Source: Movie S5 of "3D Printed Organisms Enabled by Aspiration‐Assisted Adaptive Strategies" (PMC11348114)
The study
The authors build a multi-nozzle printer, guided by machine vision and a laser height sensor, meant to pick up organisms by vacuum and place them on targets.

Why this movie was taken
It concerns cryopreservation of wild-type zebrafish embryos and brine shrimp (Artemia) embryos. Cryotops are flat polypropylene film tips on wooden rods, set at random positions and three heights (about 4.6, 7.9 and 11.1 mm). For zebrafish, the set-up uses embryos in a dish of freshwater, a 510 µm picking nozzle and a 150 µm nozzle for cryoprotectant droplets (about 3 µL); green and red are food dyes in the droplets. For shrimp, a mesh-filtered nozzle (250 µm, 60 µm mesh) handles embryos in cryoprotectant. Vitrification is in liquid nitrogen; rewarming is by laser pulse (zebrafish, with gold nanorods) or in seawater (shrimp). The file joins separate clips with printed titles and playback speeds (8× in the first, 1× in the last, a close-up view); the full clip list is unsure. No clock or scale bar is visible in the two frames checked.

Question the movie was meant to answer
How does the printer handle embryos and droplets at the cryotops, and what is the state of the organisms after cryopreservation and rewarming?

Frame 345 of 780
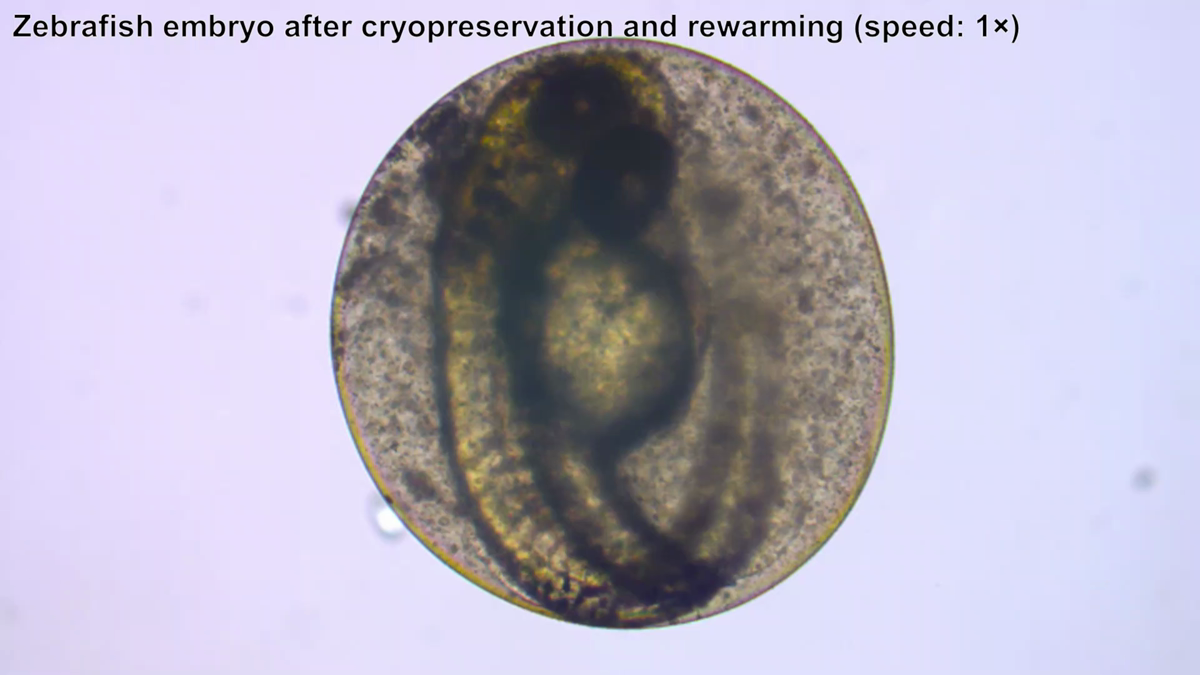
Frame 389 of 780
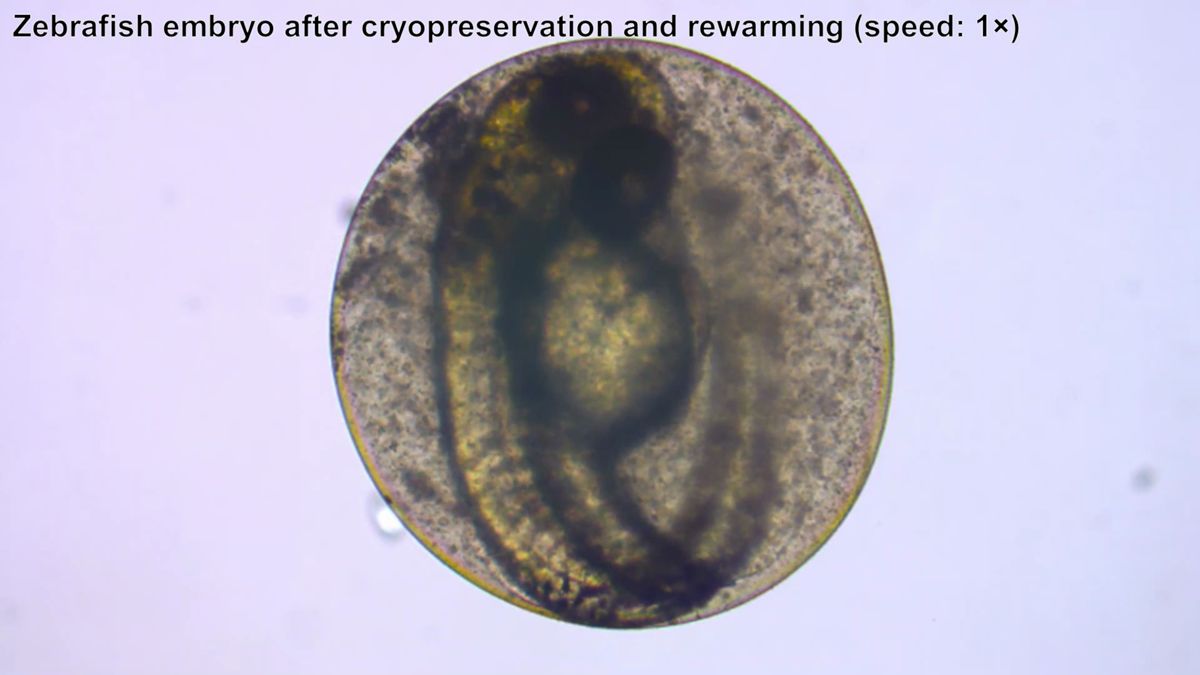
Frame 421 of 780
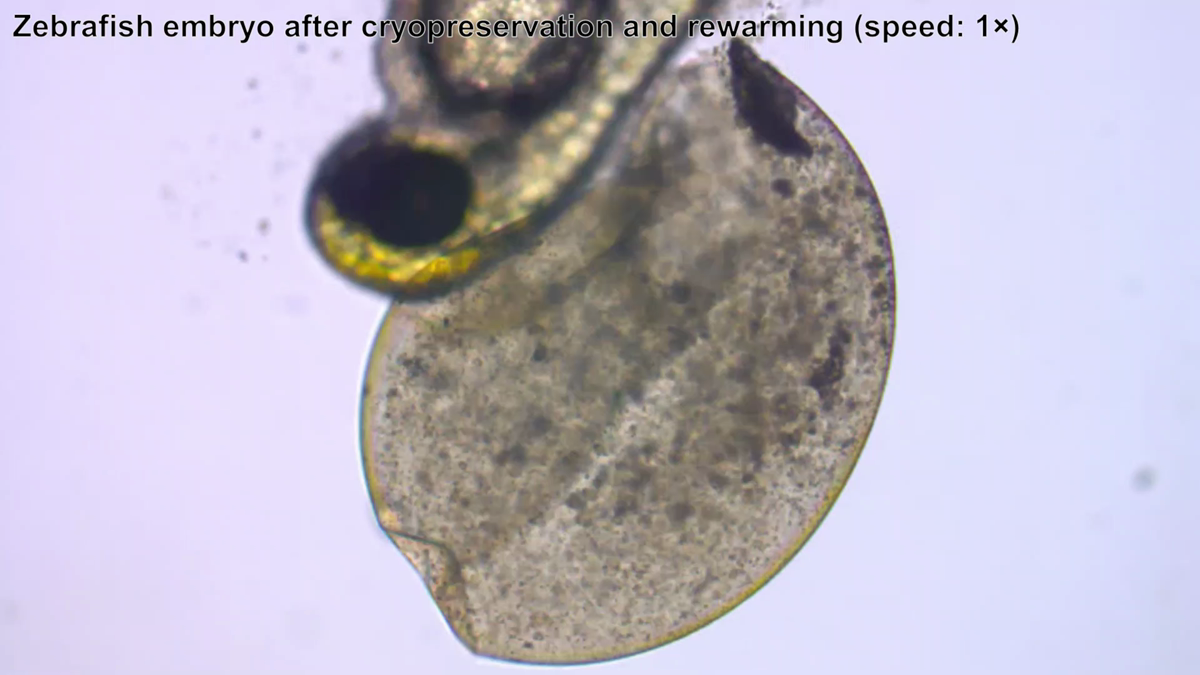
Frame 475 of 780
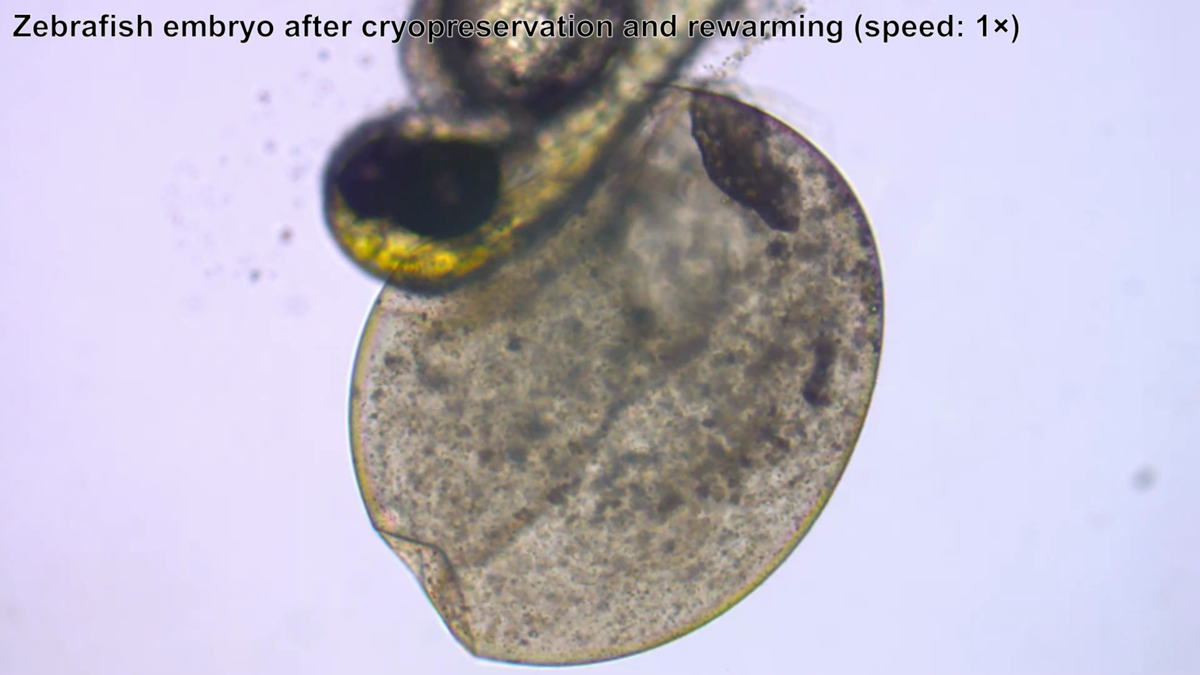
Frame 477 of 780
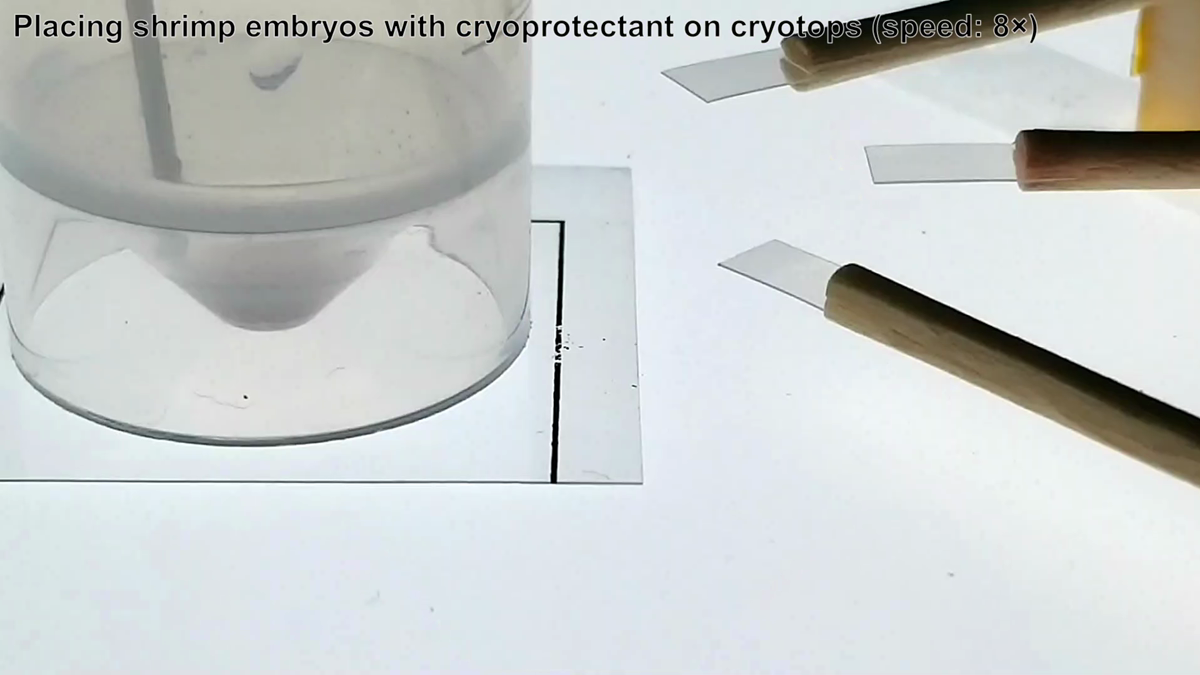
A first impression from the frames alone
The embryo flips posture and then appears outside its chorion, each between sampled frames with no visible tool. The embryo is still through frame 389. At 401 it shows a nearly mirror-image posture, with the yolk on the other side of the trunk, inside a chorion of almost the same outline. At 421 the head and yolk lie in open water. Magnification appears unchanged. Strong trunk contractions and hatching enzyme could produce both events in an embryo of this age, which would be the best sign of working nerve and muscle in this clip. Edits, manual dechorionation or a chorion weakened by freezing or laser heating fit equally well. Which of these happened decides whether the zebrafish result shows function or only preserved form.

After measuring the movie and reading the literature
Thawed zebrafish embryo twitches, then hatches on camera
One zebrafish embryo labelled as frozen and rewarmed lies still, suddenly rolls over inside its egg shell, and less than a second later is out head first, most likely by its own muscle action, an outcome already reported for embryos thawed this way.

What cannot be tested comes first. Only every second file frame was available, there is one animal and no control clip, and neither the camera file nor handling notes exist here. Muscle drive is therefore inferred, not shown.

The first reader's two events are real and fall at 389->391 and 411->413.

The roll. Through all 23 frames of 345-389 the chorion edges stay within 1 pixel. At 391 yolk and trunk have swapped sides while the head remains up and the tail bend down: the animal has rolled about its long axis. The chorion is displaced by about 6 pixels and then keeps drifting up and left until 411. A case that starts to move exactly when the animal turns is what an internal kick would give; a splice would have to match both position and onset. No frame catches the bend itself.

The exit. At 411 the chorion is round. At 413 both eyes lie beyond its outline, it is buckled, and dark axial stripes cross it; at 415-421 the trunk leaves at upper right. Specks beside the head go from 0 at 411 to 2, 3 and 11 at 413, 415 and 417, and the chorion's recoil fades by about 435. These are the after-effects of a very recent rupture. A bubble keeps its place to about 0.2 pixel, and no tool is seen, including along the top edge. Against an uncut record, the chorion bottom jumps 30-58 pixels against its drift and its pattern could not be matched, so a short cut before 413, or a tool out of view, is not excluded.

Timing. Shrimp droplets land 72 and 74 frames apart; with the paper's 20 s each and the 8x label, the file runs near 29 frames per second. Each jump then takes about 70 ms and they are about 0.75 s apart.

I put spontaneous hatching at about 80% for this embryo. Enzymatic weakening followed by tearing movements is the established route at this age; added weakening by freezing or heating cannot be separated. After the exit there is no further bend, and no heartbeat was resolved, so the clip supports a brief motor act in 1 of 1 embryo, not swimming or lasting health.

The source paper cites this movie for survival and uses movement and heartbeat as its day-1 criterion; no passage read describes the event, and the Figure S17B image could not be opened. The outcome is not new: the laser-nanowarming study it builds on reports hatching after 48 h in 9% of embryos (abstract quoted; paper not opened). Real, probable and expected.

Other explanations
1) Time cut (about 0.10, nearly all at the exit). Roll: a cut would need the chorion to match to about 6 px and start drifting on the same frame. Exit: the chorion bottom jumps 30-58 px, against the drift direction, and its debris pattern does not match, so a cut of the moment before 413 is not excluded; few specks at 413 and growing recoil and debris afterwards argue that any gap is short. The background step is raised at 413 (0.26) but also at 407 (0.32) and 451 (0.38), where no jump occurs, so that test is inconclusive.
2) Manual rolling or dechorionation (about 0.05). No tool, unchanged bubble; but the head and tear lie near the top edge, and a tool above the frame or in a missing frame cannot be excluded.
3) Passive burst of a chorion weakened by freezing, laser heat or swelling (about 0.04). Does not explain the earlier roll inside an intact chorion; it may assist a muscle-driven tear.
4) Water current or dish movement (about 0.01 as cause of the jumps). It may explain the slow drift: in 441-475 chorion and debris both creep right by about 15 px, and the drift in 393-411 slows little. In 423-437 chorion, head and debris move differently, so that motion is not a rigid shift.

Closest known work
Nearest result, NOT opened (no PMC copy found; abstract quoted in this paper's supplement): Khosla 2020 Adv. Biosyst., same laser nanowarming, movement after 24 h 11%, hatching after 48 h 9%, swimming after day 5 3%, n=282. Same outcome; manual handling; whether it has a hatching movie is unknown. Khosla 2017 ACS Nano, not opened, abstract in a check: movement at 24 h 10%.
Nearest paper opened: PMC5412296, choriolysin weakens the chorion and the larva's spontaneous movements tear it at 48-72 hpf. Same mechanism as proposed here; unfrozen embryos. Also opened: PMC9732867, zebrafish hatching stage and chorion softening, unfrozen; PMC10215823, mentions laser-warmed zebrafish, no hatching match; PMC8188207, no zebrafish match. Left as new: at most a filmed example in one printed, rewarmed embryo.

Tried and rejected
Mirror-image edit: flipped correlation 0.74, rejected. Background-noise continuity as splice test: inconclusive; similar steps occur where nothing jumps. Heartbeat or pre-roll movement in 345-389: none resolved; the same measure was not validated on a known beating heart, so absence means nothing. Silhouette centroid: contaminated by title text, replaced by edges and patch tracks. Template tracks across 389->391 scored only 0.31-0.86 and disagreed, so edges were used for that step. Chorion pattern across 411->413: no visual match.

